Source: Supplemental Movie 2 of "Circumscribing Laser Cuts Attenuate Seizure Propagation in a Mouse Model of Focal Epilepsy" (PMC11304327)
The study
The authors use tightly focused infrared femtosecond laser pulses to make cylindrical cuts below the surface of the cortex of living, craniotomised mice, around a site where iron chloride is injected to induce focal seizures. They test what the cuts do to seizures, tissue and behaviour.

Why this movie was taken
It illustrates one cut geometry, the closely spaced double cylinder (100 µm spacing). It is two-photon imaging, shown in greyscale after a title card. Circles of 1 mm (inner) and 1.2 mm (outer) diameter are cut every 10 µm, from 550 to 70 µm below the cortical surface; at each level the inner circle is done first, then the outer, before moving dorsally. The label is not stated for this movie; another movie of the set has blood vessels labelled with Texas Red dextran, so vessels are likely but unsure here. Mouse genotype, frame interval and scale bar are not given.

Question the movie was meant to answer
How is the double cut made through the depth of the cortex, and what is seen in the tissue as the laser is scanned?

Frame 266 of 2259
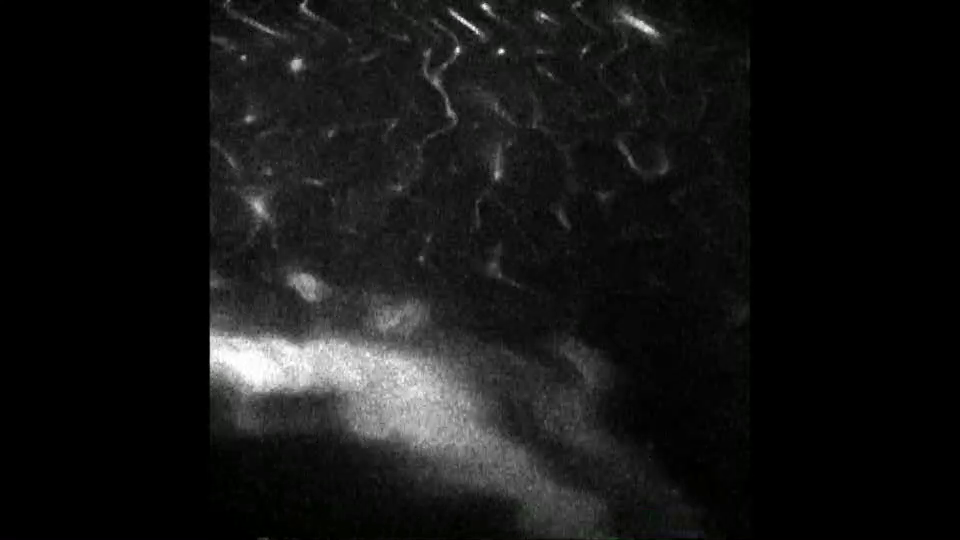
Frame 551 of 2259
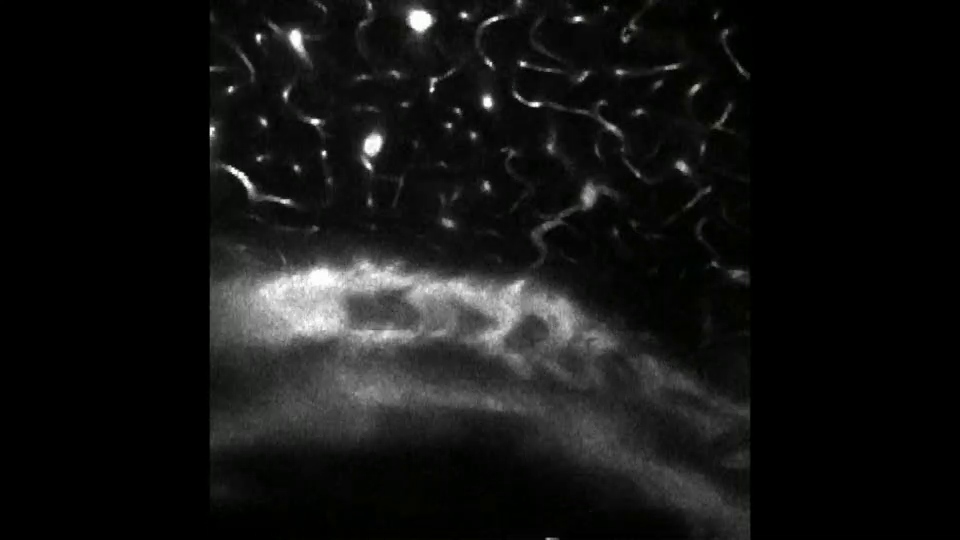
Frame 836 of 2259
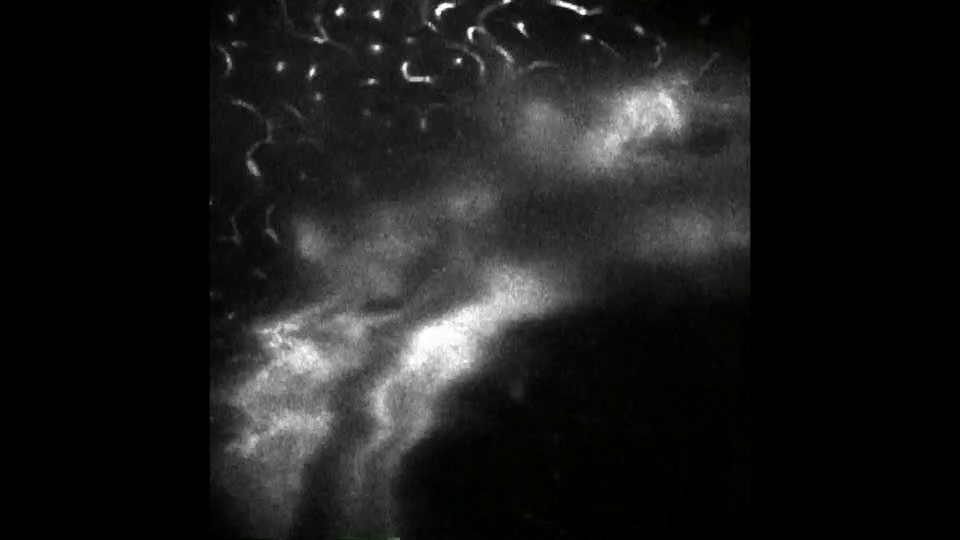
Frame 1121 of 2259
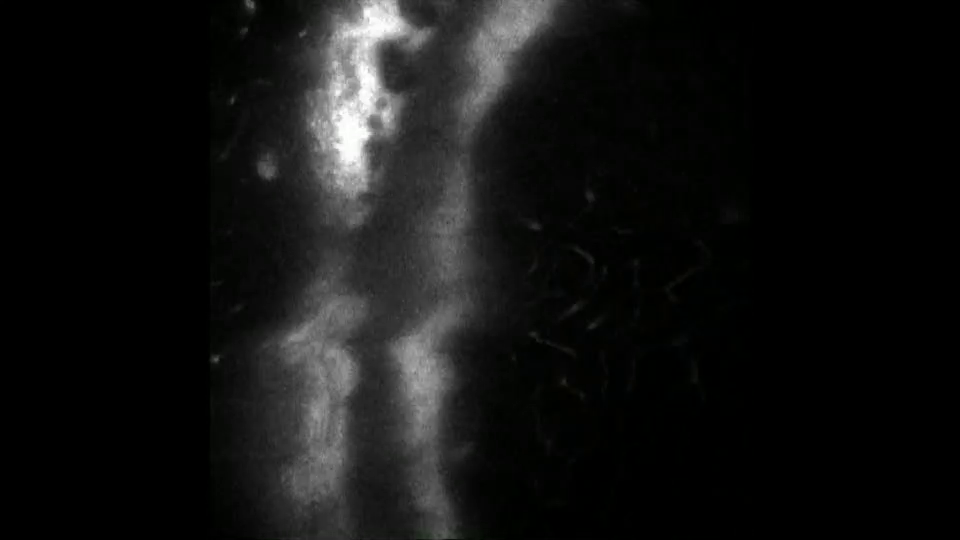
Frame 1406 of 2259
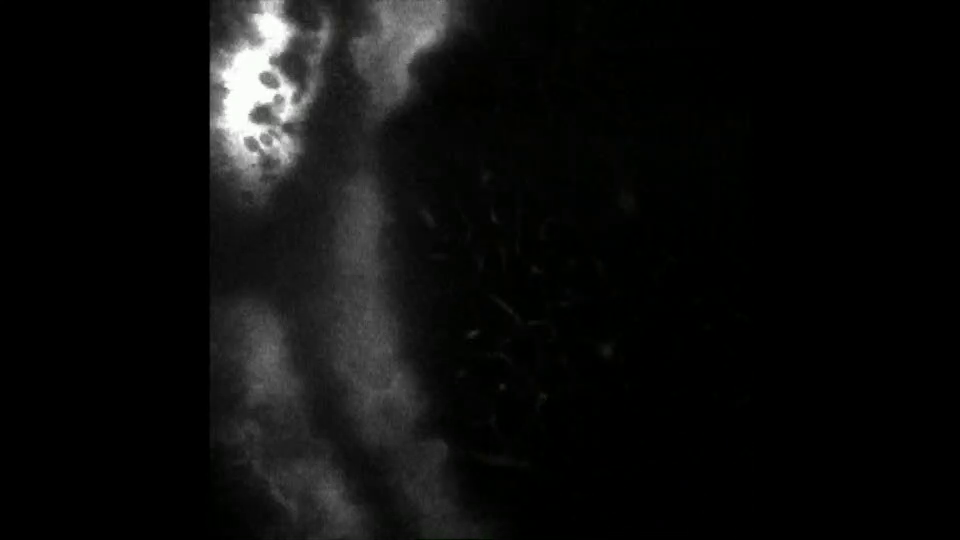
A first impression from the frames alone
The strip between the cuts shows no dye-filled capillaries. In frames 584, 777, 1163 and 1227 the strip is dark or hazy, with no recognisable capillary segments. In the same frames capillaries are visible inside the ring, outside it, or both. Cortical capillaries are spaced tens of micrometres apart, so a strip about 100 µm wide would have most of its sideways links cut on both sides. The likely result is collapse, clotting or loss of filling. The double cut may therefore make an ischaemic shell of tissue rather than just two thin walls, and part of its effect on seizures could come from silencing or killing that shell. Haze from the bright tracks could hide faint capillaries, so this is unproven.

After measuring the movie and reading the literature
No capillaries visible between paired laser cuts
In 7 of 7 frames measured from one mouse movie, almost no dye-filled capillaries can be seen in the narrow strip between two closely spaced laser cuts, but glow from leaked dye may hide them, so the movie cannot tell whether the strip lost its blood supply.

When two concentric walls are cut 100 µm apart in cortex, is the tissue between them left without blood? The first reader saw no capillaries there and suggested an ischaemic shell. The absence holds in 7 of 7 frames of this one movie. Its cause is not settled: flow, fresh dye and hypoxia cannot be tested here.

A noise-scaled line detector found almost nothing in the strip (0-0.4% of pixels) and 3-16% in the interior flank, and the result held at three thresholds. The same detector finds capillaries across the 300 µm strip of Movie S3 in 3 of 3 frames.

The strip is a poor place to look. Cuts are about 55 µm wide and the gap between the tracks is 34-63 px in six frames, roughly the same in micrometres. Its haze exceeds the median capillary peak in 7 of 7 frames. Dye was injected before ablation, and the authors report plasma leaking at the cut border. Synthetic capillaries that replace this haze were never recovered in 6 of 7 frames. Beside single and widely spaced cuts detection also drops within about 45 px, so the strip is largely two such margins meeting. Contrast also fell at all distances after the first lap.

Several measurements go the other way. If haze only adds to capillary brightness, most bright synthetic capillaries would have been found, 16-24 of 24. The strip is emptier than far-side margins of matched haze in 7 of 7 frames, pooled 0.0016 against 0.0251, although in three frames the margin is nearly as empty and many of its detections look like track-edge texture. In Movie S3 some capillaries are visible through similar haze, though the capillaries there are brighter. I therefore rate masking as the sufficient cause at about 0.55 and true early loss of filling at about 0.3.

Published work leans against collapse: near single ruptured arterioles 1 of 240 capillaries was missing and 3 stalled, with flow slowed by 20%. Two continuous walls are a harsher injury, and injury to single capillaries can lower flow in neighbours. The source paper analyses flow for the encircling cut, not this strip. Close double cuts did not improve blocking, and wide double cuts had similarly few daily seizures, so a dead shell is not needed to explain the outcome.

What remains new is only an absence from view. Fresh dye of another colour after cutting, with red-cell flux in the strip, would decide it.

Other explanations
1. Real early loss of filling in the strip (clotting, compression, severed side links): about 0.3, possibly together with masking. For: the four measurements listed against masking. Against: after rupture of single arterioles only 1 of 240 capillaries within 125 µm was missing and 3 stalled at 1.5 h (PMC3197572), a milder injury than two walls; vessels entering from above are not yet cut at these levels (inference from the bottom-up order).
2. Destruction by the cuts themselves: about 55 µm wide, leaving roughly 45 µm between walls. Contributes; does not by itself empty the strip.
3. General loss of capillary contrast after the first lap (gain, display scaling, shadow or true dimming). Seen; cause unknown; not strip-specific.
4. Too few capillaries expected in a narrow strip: unlikely alone, 7 of 7 frames near zero.
5. An ischaemic shell that explains part of the seizure effect: untested here, under 0.1. Close double cuts did not improve blocking of propagation, and daily seizures were 5 with close and 3 with wide double cuts, although the wide strip keeps visible capillaries.

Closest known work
PMC3197572 (opened), the nearest result: femtosecond rupture of single penetrating arterioles in mouse cortex; nearby capillaries mostly kept flowing, speed down 20%. Same: laser rupture, plasma leakage, two-photon readout. Differs: one point, not two continuous walls.
PMC11304327 (source, opened): same cuts; leakage at the border, spared vessels near single cuts. Does not assess the strip.
PMC11406265 (opened): laser injury of single capillaries; where they regress, lasting lower flow in uninjured neighbours. Differs: single capillary, no cut walls.
PMC4893707 (search summary only, not opened): X-ray microtransections for seizures.
Left as new: only that the 100 µm strip shows no visible capillaries in this movie; any perfusion claim remains untested.

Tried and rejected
- Segments per area did not discriminate: strip 4.8-9.6 per 10,000 px, flanks similar; at that low threshold noise fragments count. Replaced by thresholded line score.
- A check returned no output and a check stopped partway; rerun in reduced form.
- Frame 457 dropped because its axis left the gap.
- Matched-haze test was meant to settle masking and came out partly against it; limited by edge texture and by brighter capillaries in S3.
- Flow not testable: the stage moves between frames.
- Axes and frames were chosen by hand; detector scale was not varied.

